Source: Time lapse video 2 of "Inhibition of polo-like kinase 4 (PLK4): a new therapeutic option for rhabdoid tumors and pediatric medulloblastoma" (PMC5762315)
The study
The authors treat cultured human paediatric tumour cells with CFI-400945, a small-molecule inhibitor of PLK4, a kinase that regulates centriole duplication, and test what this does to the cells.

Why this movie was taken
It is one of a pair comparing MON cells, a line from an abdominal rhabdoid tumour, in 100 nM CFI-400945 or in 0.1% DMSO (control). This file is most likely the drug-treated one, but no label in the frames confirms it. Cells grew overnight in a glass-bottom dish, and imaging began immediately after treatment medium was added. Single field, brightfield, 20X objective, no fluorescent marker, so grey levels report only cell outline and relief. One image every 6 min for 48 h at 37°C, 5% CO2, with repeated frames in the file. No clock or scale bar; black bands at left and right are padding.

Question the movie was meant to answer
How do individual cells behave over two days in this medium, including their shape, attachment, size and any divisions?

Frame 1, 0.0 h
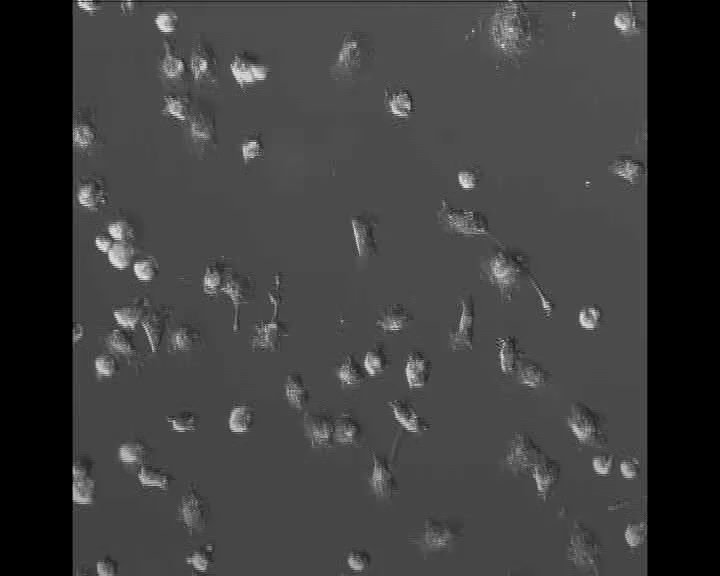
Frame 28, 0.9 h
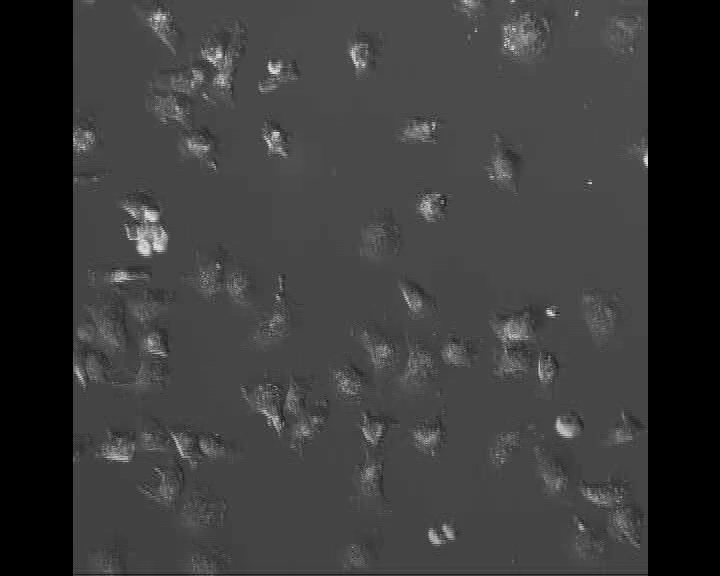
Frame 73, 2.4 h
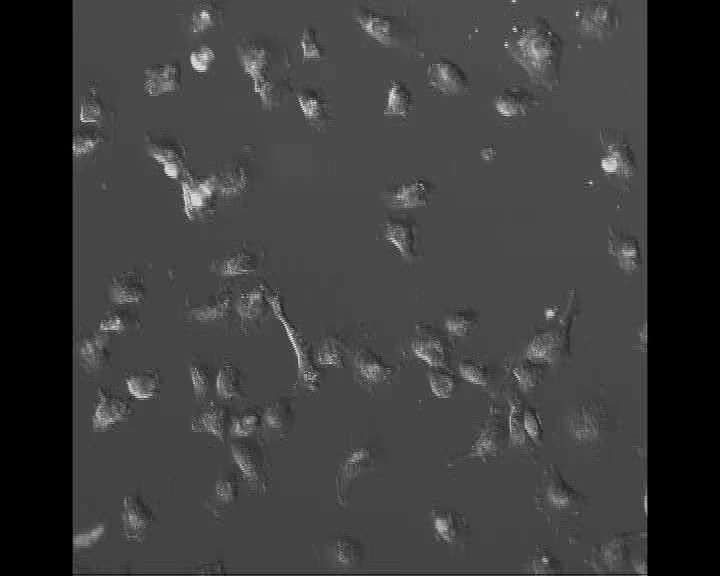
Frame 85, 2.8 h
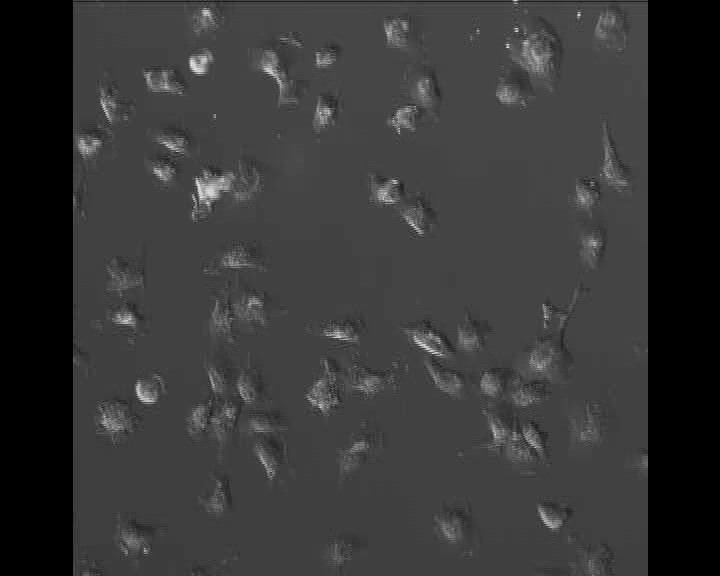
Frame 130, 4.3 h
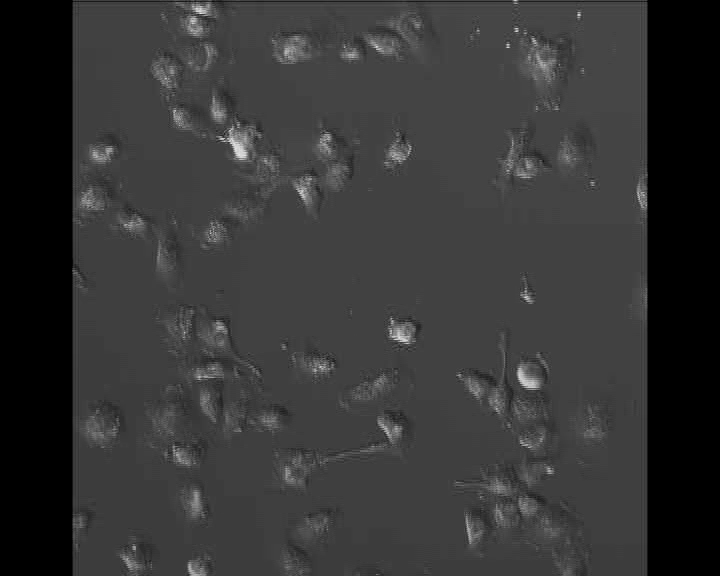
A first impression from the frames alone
Furrows start, and one regresses, only in the first hour; later rounded cells show no furrow at all. Seen: three round bodies pinch by 0.9 h and one merges back by 1.1 h. After that, the rounded cells followed respread singly without an indentation. Known: centriole depletion after PLK4 inhibition should need more than one cycle, while the midzone and furrow depend acutely on Aurora B. Inference: cells already near anaphase when the medium changed could begin a furrow but not hold it, while cells entering mitosis later never specified one. That two-step failure suggests fast loss of the furrow signal rather than gradual centriole loss. Three early furrows are too few for certainty.

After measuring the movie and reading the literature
Drugged tumour cells stop pinching within an hour
In one field of drug-treated tumour cells, the three pinching events seen all fell in the first hour and one merged back, whereas none of 57 isolated later roundings visibly pinched, which is too soon for centriole loss to be a likely cause.

The cause cannot be tested here: the frames show neither chromosomes nor Aurora B, there is one drug field of the ten filmed, and no selective inhibitor movie. What can be tested is who pinches and when.

Dividing cells round up, pinch and spread as two. In the drug field three cells pinch, all in the first hour. A cell at the lower edge rounds by 0.5 h, has two lobes at 0.9-1.0 h and is one body at 1.1 h. Two on the left, round when filming began, split at 0.2-0.4 h; one seems to finish, the other is lost in a clump. So 1 of 3 regressed and 1 of 3 seemingly succeeded, which weakens the reader's idea that early furrows cannot be held.

After that, 0 of 57 isolated roundings pinched by eye. The first rounded at 0.9 h and the next at 2.0-4.7 h. Eighteen were viewed over the whole track or its last 28 images, the rest only around respreading. In the control, 24 chosen tracks all pinched, two of them a touching pair, and none visibly re-fused within 42 min, though some became too faint to judge. Scrambled reading gave 24/24 control, 3/3 early drug and 0/36 later drug; I had selected the rows, so this shows consistent reading, not a rate. An automatic score went against a clean split, flagging 19/57 drug roundings.

The paper reports reattachment without division and blames centriole depletion. Two things speak against that. Failure comes within hours, in cells that should already have their centrioles (inference). And its own Figure 4 shows centrioles slightly raised at 100 nM, reduced only at 500 nM. The ploidy series, 4N above 2N by 9 h, fits failure in the first division.

Aurora B is a plausible target: assay IC50 70.7 nM, below the dose. The same laboratory later found no polyploidy with centrinone and proposed Aurora B, so this idea is already in print. Others argue for PLK4, and an acute PLK4 role or exit without anaphase remains possible. The longer round time, 66 against 42 min, is not obviously explained by Aurora B alone.

What remains new is the timing in live cells of this one field: furrows among cells rounding by about half an hour, none among 57 roundings from 0.9 h. The start-then-hold idea rests on one cell.

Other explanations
1. Centriole depletion (authors' reading). For: PLK4 is the most potently inhibited, IC50 4.85 nM. Against: non-furrowing exits from 1.6 h, before a cycle could dilute centrioles (inference); the paper's own count at 100 nM is not reduced (Figure 4D); centrinone gave no polyploidy. 3%. Centriole excess is also a poor fit to a first-hour effect.

2. Acute non-centriolar PLK4 role in cytokinesis. For: would be equally fast; proposed in a paper cited in PMC8222327, not opened. Against: centrinone does not reproduce polyploidy. 15%.

3. Exit from mitosis without anaphase, so no furrow is placed. For: 66 against 42 min round time. Not excluded in brightfield; may itself follow Aurora inhibition. As a cause independent of Aurora kinases, 10%.

4. Missed furrows or misread neighbours. For: the dip score flagged 19/57; 39 of 57 were not viewed for the full track; a furrow under 6 min would be missed. Against: same view shows furrows in all control tracks chosen; 18 full-track drug strips show none; touching round cells 103 and 108 arose separately. Under 5% as an account of the whole pattern.

5. Cell A regressed by chance, unrelated to drug. For: n=1. Against: 0/24 control tracks visibly re-fused within 42 min, but that does not exclude a rate of several per cent. 20% for that cell.

6. Early round bodies are weakly attached cells. True of some frame-1 cells (track 7); not of A-C, which formed two lobes.

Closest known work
Nearest opened: PMC6540285 (passages). Same laboratory, MON among its lines; CFI-400945 gives polyploidy, centrinone does not, and they hypothesise AURKB rather than PLK4. Same idea about cause. Left as new: when the failure begins after drug addition (3 early furrows, 1 regression, then 0 of 57), in live cells.

PMC7519924 (passages): Ewing sarcoma, CFI-400945 gives 8n cells, centrinone G2/M arrest; cites the Oegema/Kawakami dispute. No furrow timing in passages read.
PMC8222327 (passages): binucleate cells and cytokinesis failure at 48 h; argues for PLK4. End-point in passages read.
PMC4685510 (passages): cytokinesis failure as live readout of Aurora B inhibitors; other drugs.
PMC11711630 (abstract in search only): Aurora B inhibitors cause polyploidy.
PMC3672163 (abstract in search only): Aurora B at the equatorial cortex and stable furrow ingression.
Not opened: Oegema 2018 and Kawakami 2018 (ids tried were not in the open collection), so earlier live timing for this drug may exist there.

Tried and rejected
Two-peak dip score: poor specificity, 19/57 later drug roundings flagged at >0.35 against 23/24 control, and cell A missed because its furrow lay outside the end-of-track window; I suspect neighbours, halo arcs and debris but did not inspect each flag. Touching drug cells 103 and 108 as a late division: rejected, each rounded separately. Right-edge pair at frames 1-7 as a fourth furrow: rejected, two bodies already in frame 1. Control tracks 60, 68, 69, 72, probably 84 as failures: rejected, furrowed earlier. Control tracks 20 and 21 as two isolated divisions: corrected to one touching pair. Round-time difference not pressed: it depends on a brightness threshold.

